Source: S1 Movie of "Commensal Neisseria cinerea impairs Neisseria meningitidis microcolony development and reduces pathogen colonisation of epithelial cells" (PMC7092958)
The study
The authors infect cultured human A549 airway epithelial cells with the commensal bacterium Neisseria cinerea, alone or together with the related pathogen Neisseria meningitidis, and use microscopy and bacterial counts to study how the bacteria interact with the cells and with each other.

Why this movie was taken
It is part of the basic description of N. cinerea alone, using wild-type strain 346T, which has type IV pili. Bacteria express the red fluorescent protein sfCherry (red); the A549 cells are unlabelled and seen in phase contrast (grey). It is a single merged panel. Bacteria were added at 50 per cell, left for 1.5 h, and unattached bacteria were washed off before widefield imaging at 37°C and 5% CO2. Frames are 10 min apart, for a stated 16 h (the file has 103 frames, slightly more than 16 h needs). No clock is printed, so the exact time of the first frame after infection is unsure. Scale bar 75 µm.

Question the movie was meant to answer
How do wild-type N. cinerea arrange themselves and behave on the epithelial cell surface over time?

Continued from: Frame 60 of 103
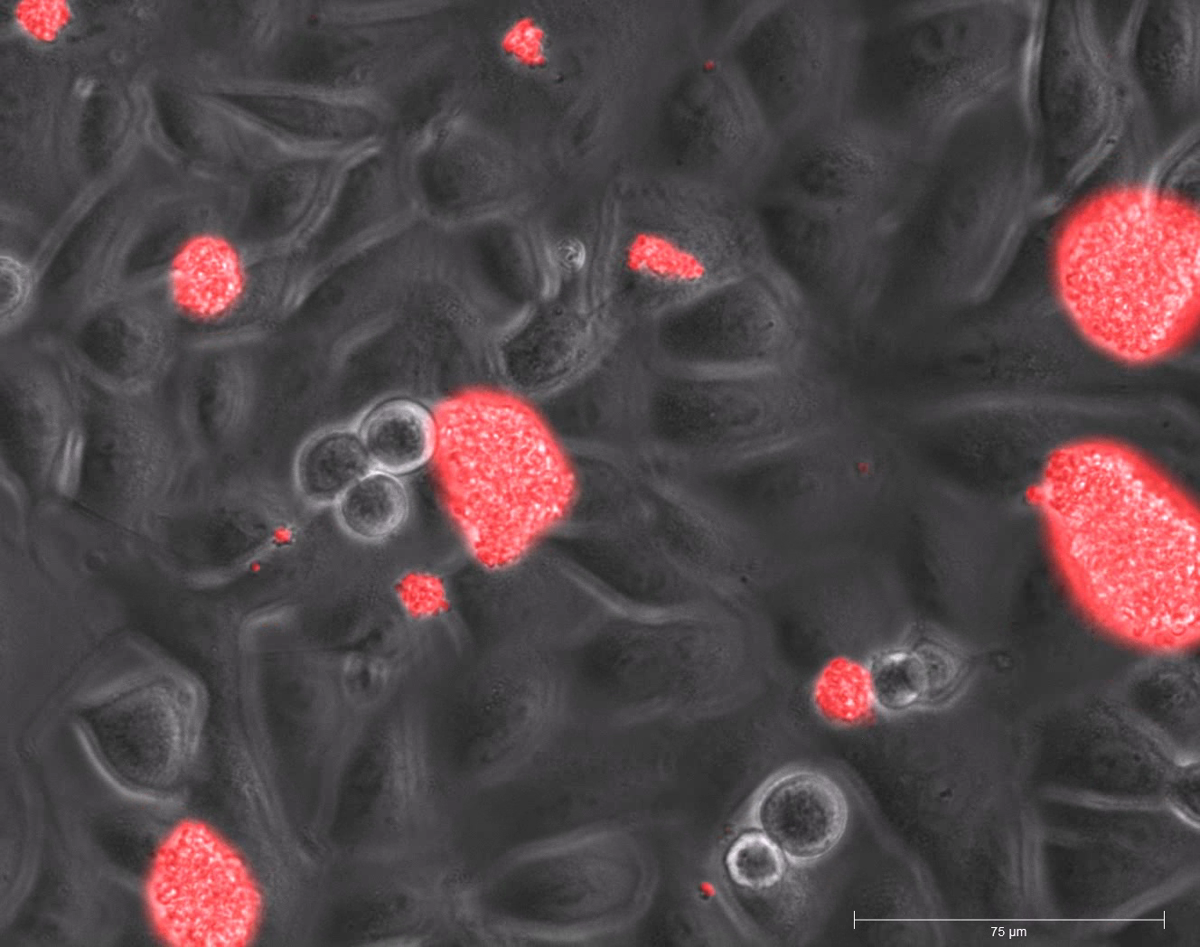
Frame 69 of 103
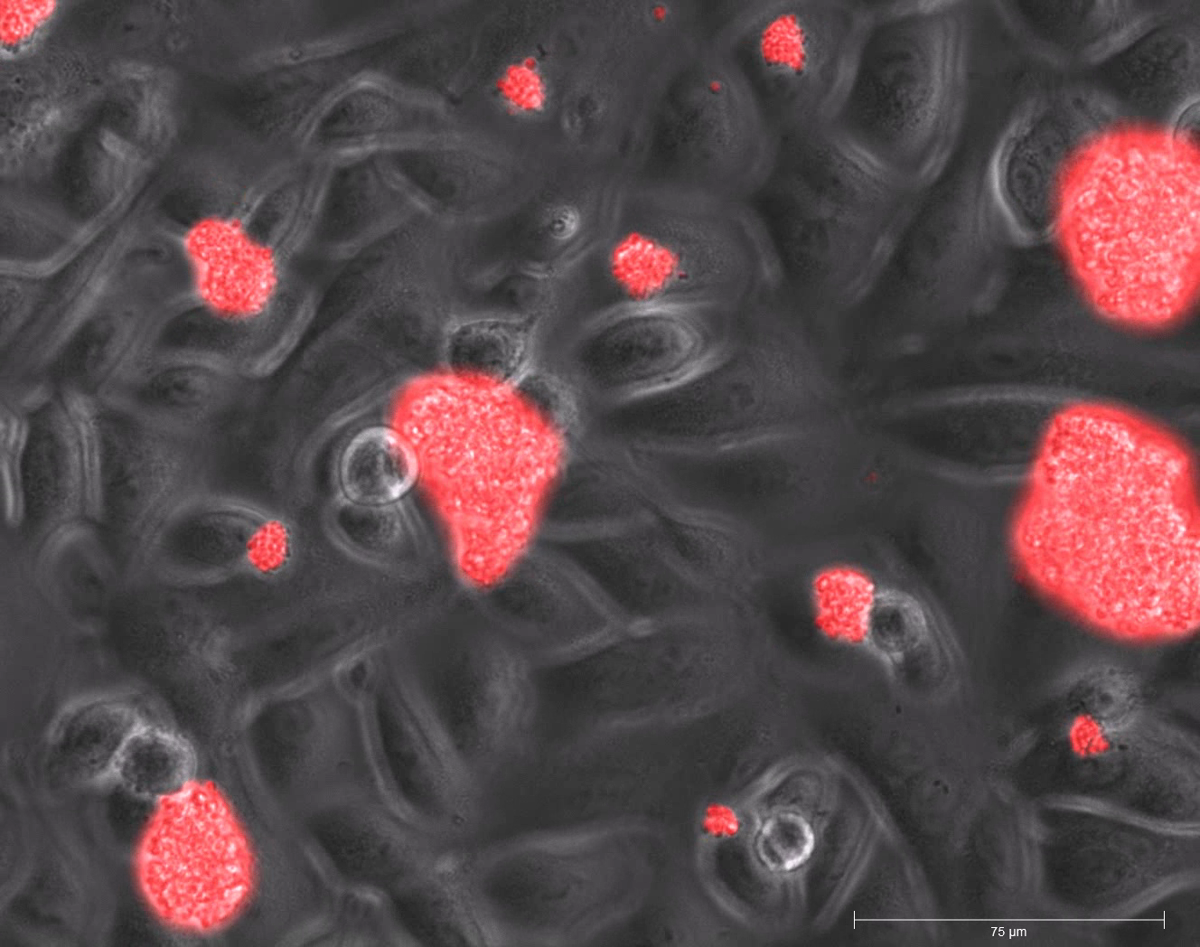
Accretion is now feeding *N. cinerea* aggregates faster than they can relax into spheres. Within ten minutes, the cluster below the founder disappears as the founder's tip extends toward it, so absorption is likely. The founder then reaches roughly 52 by 41 µm but keeps a tapered tail, perhaps because host adhesion or piliated traction resists rounding. The ovoid edge colony also bulges suddenly and broadens; fusion probably contributed, though its hidden part may have moved into view. By contrast, the 18 µm strip compacts within 30 minutes, so small aggregates can rearrange quickly.

Small groups remain transient. One appears near the colony on a still-rounded daughter cell and is gone ten minutes later. That colony had already turned from round to blocky while the group was separate, so detachment is as likely as capture.

Colonised epithelium still proliferates: two rounded cells divide, one leaving a daughter against a large colony, and daughters beside the founder flatten. The smooth cell beside the founder has now been round for over eleven hours, since the first frame. Its neighbour took about an hour from rounding to splitting, so this is not ordinary mitosis; the cell may be arrested, poorly attached or dying.

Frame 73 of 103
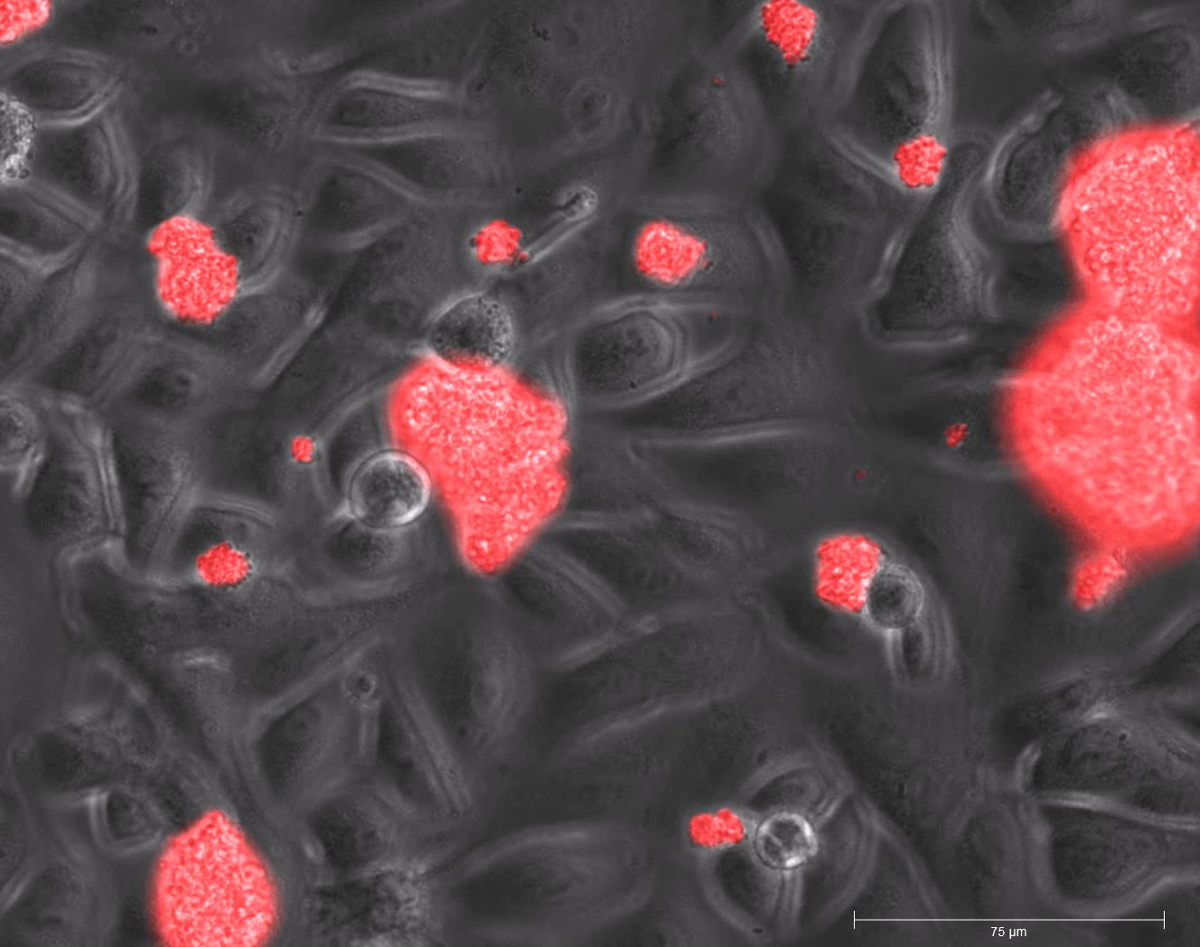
The largest *N. cinerea* colonies are now fusing with each other as well as absorbing small groups. Two edge colonies close a gap of about 17 µm in 30 minutes, slowly and then faster, touch, and ten minutes later share a neck at least 29 µm wide. The lower one rounds up. A satellite cluster leaves a rounded host cell as that cell flattens, jumps about 20 µm, and comes to lie against the lower colony's edge as a tapered tail; whether it has fused or only touches is unclear, because that edge is out of focus.

Another cluster travels roughly 37 µm toward the founder, over half of it in ten minutes, then stops. Clusters moving in different directions at once argue against steady flow alone. Piliated traction or host movement could carry them, and brief detachment could explain the jumps. The founder barely enlarges but becomes lobed on one side within ten minutes, perhaps from uneven capture or internal rearrangement. Some groups appear abruptly, and one is visible only once.

The paired host cells touching the lower-left colony flatten, and a cell against the founder rounds up. The smooth round cell still has not divided.

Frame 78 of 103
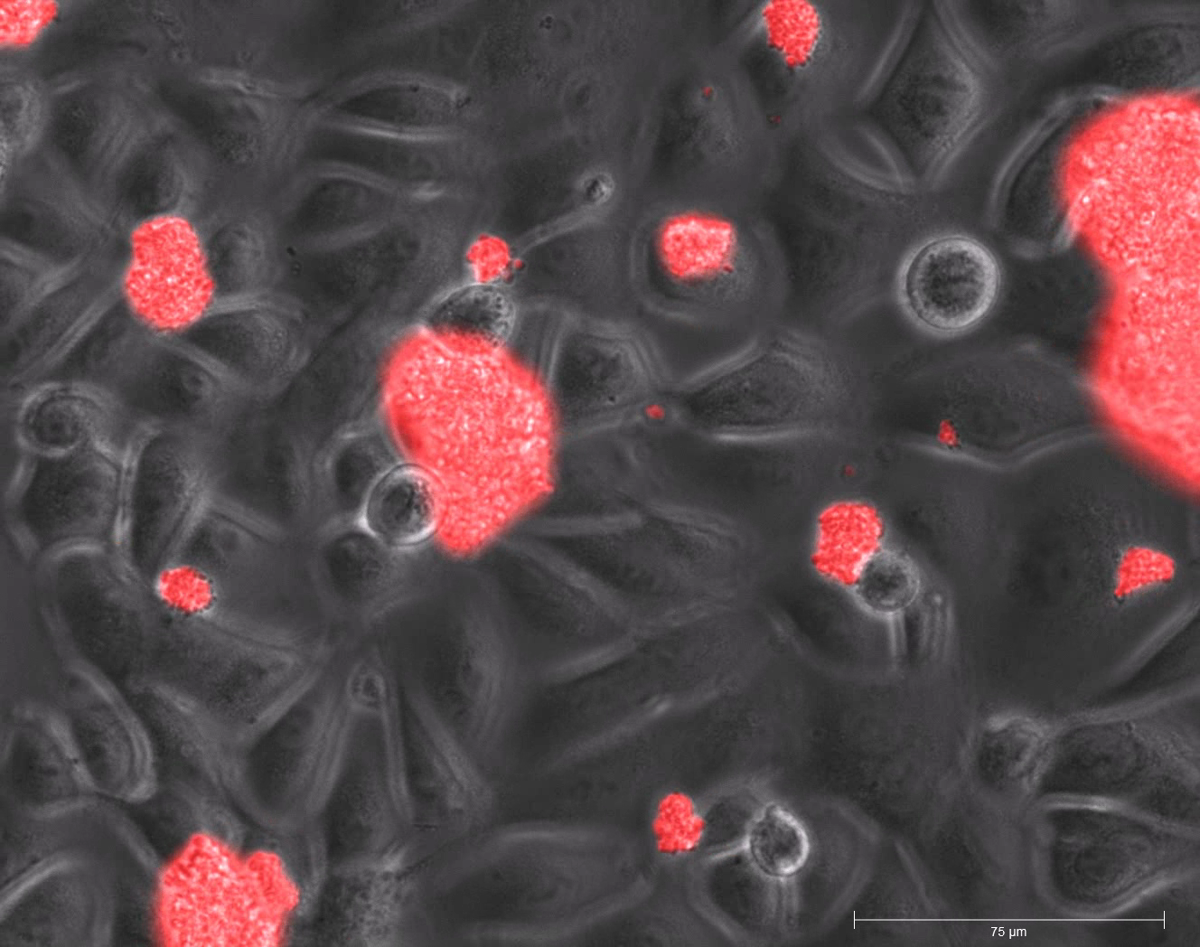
*N. cinerea* colonies are still fusing, but some of their contacts are reversible. A small cluster appears beside the lower-left colony, closes on it over about 20 minutes, and is held as a broad lobe by the last frame. By contrast, the satellite lying against the large edge colony separates within ten minutes and stays intact, so the two were only touching or loosely bound. A tiny group also touches the founder, and a similar one lies about 23 µm away afterward. Type IV pilus links may need time, or a larger contact area, to commit colonies to fusion.

Committed colonies relax: the notched upper-left colony becomes ovoid and the founder's lobed side smooths with little enlargement. The fused edge pair's neck is shallower, though the pair is also moving out of view.

A spread cell near that pair rounds within 20 minutes, probably entering mitosis. Its marginal cluster vanishes as it begins, so the host's retraction may have dislodged it. The smooth cell beside the founder remains undivided nearly 13 hours after it was first seen round, favouring arrest or death.

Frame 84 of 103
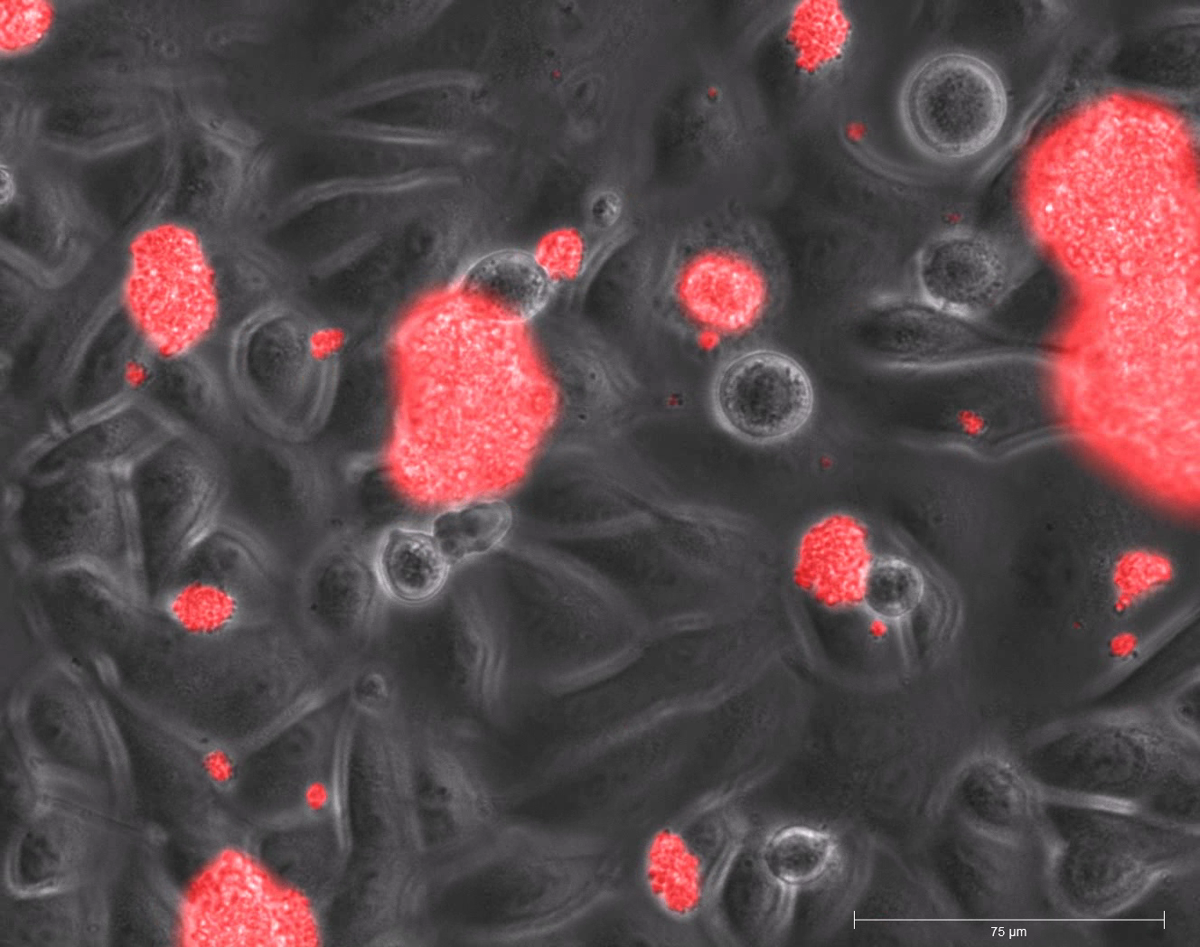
Large *N. cinerea* colonies are consolidating while a new crop of small groups settles between them. The lower-left colony takes in its lobe slowly: a notch still separates them after 30 minutes, and by an hour only a low shoulder remains, confirming fusion. The blocky colony beyond the founder becomes round. The founder draws in its tapered tail without clear enlargement, so rearrangement outweighs growth. The fused edge pair still has a waist about 110 minutes after joining, suggesting that larger masses relax more slowly. Several small clusters appear abruptly on different cells. Fragments shed from mature colonies may be reattaching, although dim groups brightening could contribute. One settles beside the now-round colony and touches it.

The cell that rounded near the edge pair divides: its chromosomes line up, it elongates, and it splits within 20 minutes. Two other cells round up, probably for mitosis. By contrast, the long-rounded cell beside the founder deforms within ten minutes, with large lobes that change position between time points. This favours blebbing, perhaps in dying, over division, but does not show that bacteria caused it.

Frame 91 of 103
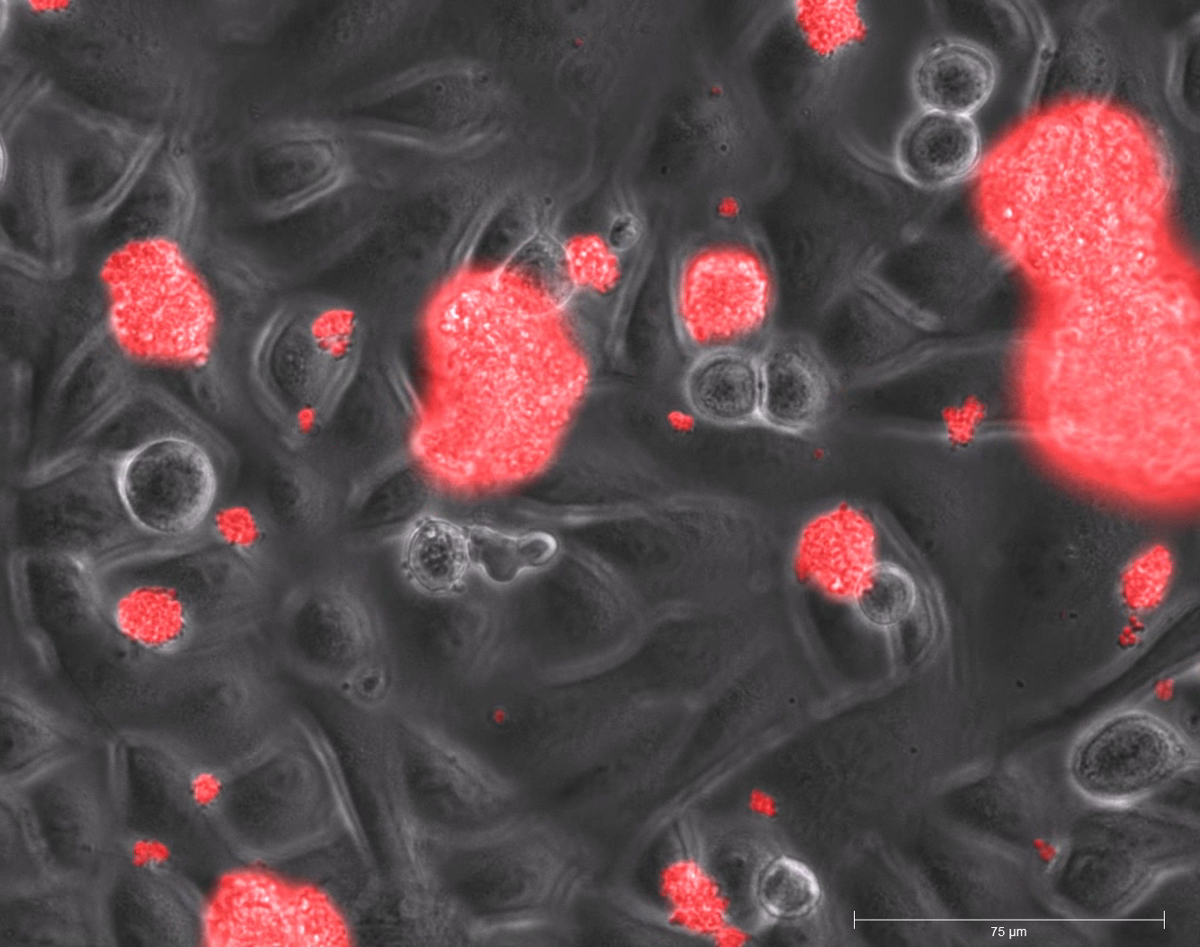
Small *N. cinerea* groups are now capturing one another, while most large colonies mainly change shape. Near the fused edge pair, a compact cluster gains neighbouring groups until it is a loose, branched chain. Ten minutes later it is a shorter, jagged clump, a change far too fast for growth and consistent with pilus-linked cocci being pulled together, though it has not rounded. The bead touching the round colony becomes a bump within ten minutes and sinks into the outline over about 40 more, so absorption is likely. A small cluster also reaches the upper-left colony and disappears at its edge, and that colony broadens. The founder becomes kidney-shaped without clear enlargement. The edge pair keeps its waist about three hours after joining, so sheer size, host contact or slow internal rearrangement may delay full rounding.

The two rounded cells were indeed mitotic: both elongate and split, leaving one daughter against the edge colony. Two others round up, one beside small bacterial clusters. The long-rounded cell below the founder keeps reshaping its lobes without dividing, strengthening the case for dying.

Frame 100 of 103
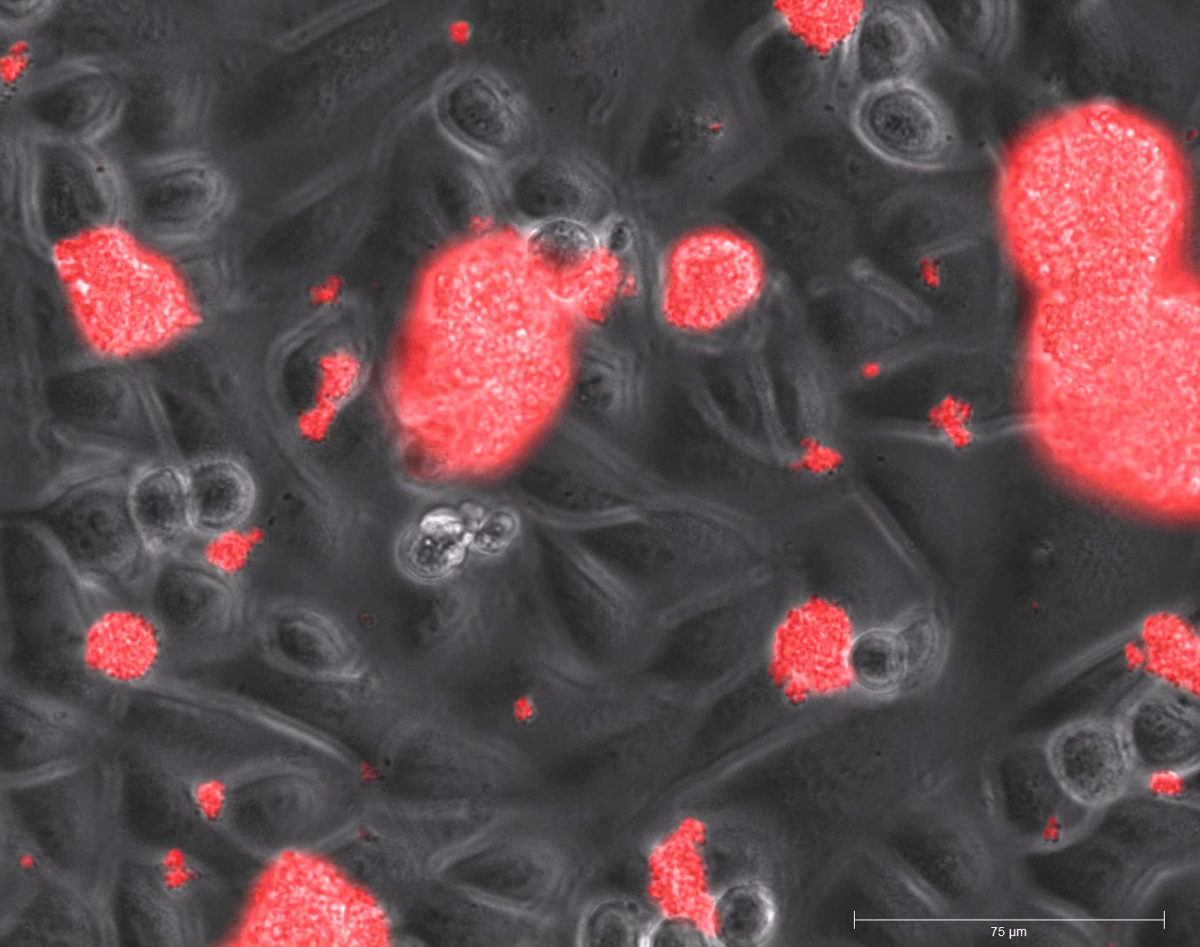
*N. cinerea* is still assembling piecemeal, and host contact or adhesion may now influence colony shape as much as cohesion does. The founder loses its concave side within 30 to 40 minutes. The neighbouring cluster, previously separated by a rounded host cell, later reaches around that cell to the founder, which suggests early fusion. Two groups on the cell beside the founder also join: they are apart 20 minutes before the end, then touch through a thin bridge that thickens in the last ten minutes.

The jagged clump near the edge pair reopens into branches and stays irregular for 90 minutes, perhaps because its cocci grip the host, so being drawn together does not always lead to compaction. The upper-left colony turns angular between host cells, whereas a smaller colony becomes rounder. The edge pair keeps its waist about 4.5 hours after joining.

Two rounded host cells elongate and split, and older daughters flatten, so colonised epithelium still proliferates. By contrast, the long-rounded cell below the founder, after hours of blebbing, contracts into bright, compact bodies. Death by fragmentation is the likeliest reading, although nothing here marks dying cells.

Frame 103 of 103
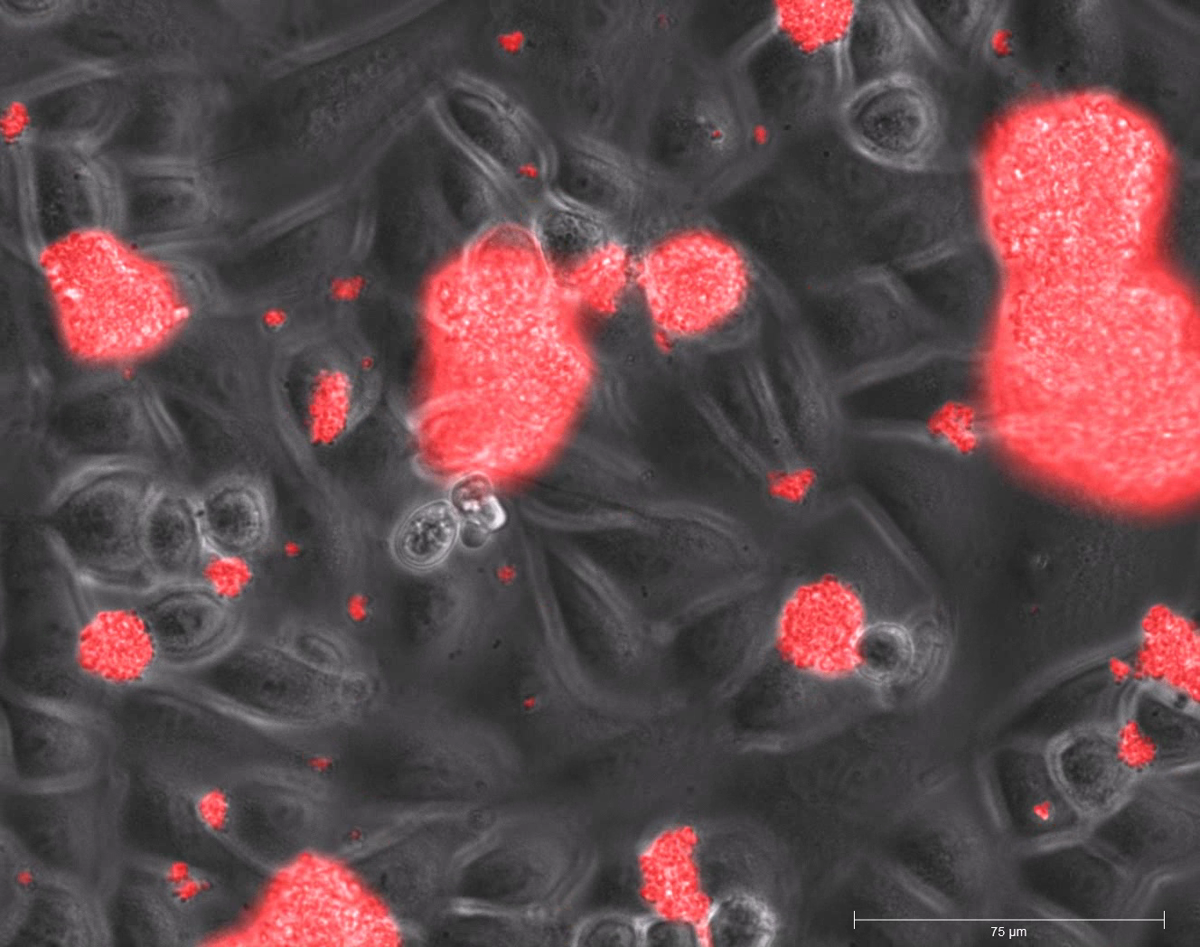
*N. cinerea* ends the movie still gathering microcolonies into larger aggregates. The two groups that had bridged on the cell beside the founder compact into one body about 10 by 18 µm, confirming fusion. The founder keeps its link with the neighbouring cluster, and the round colony beyond closes a gap of about 7 µm until darker, weakly fluorescent cocci span most of it, perhaps the start of a pilus-linked bridge. The edge pair shifts about 10 µm to the jagged clump, which packs down again, so whatever held its branches open was not permanent. The pair keeps its waist about five hours after joining.

Small groups still come and go between colonies, but no large colony visibly disperses.

The host layer remains largely spread beneath this load, with recent daughters flattening. The fragmented cell's bodies keep rearranging, some now against the founder, which suits continued breakdown; its cause remains unresolved.

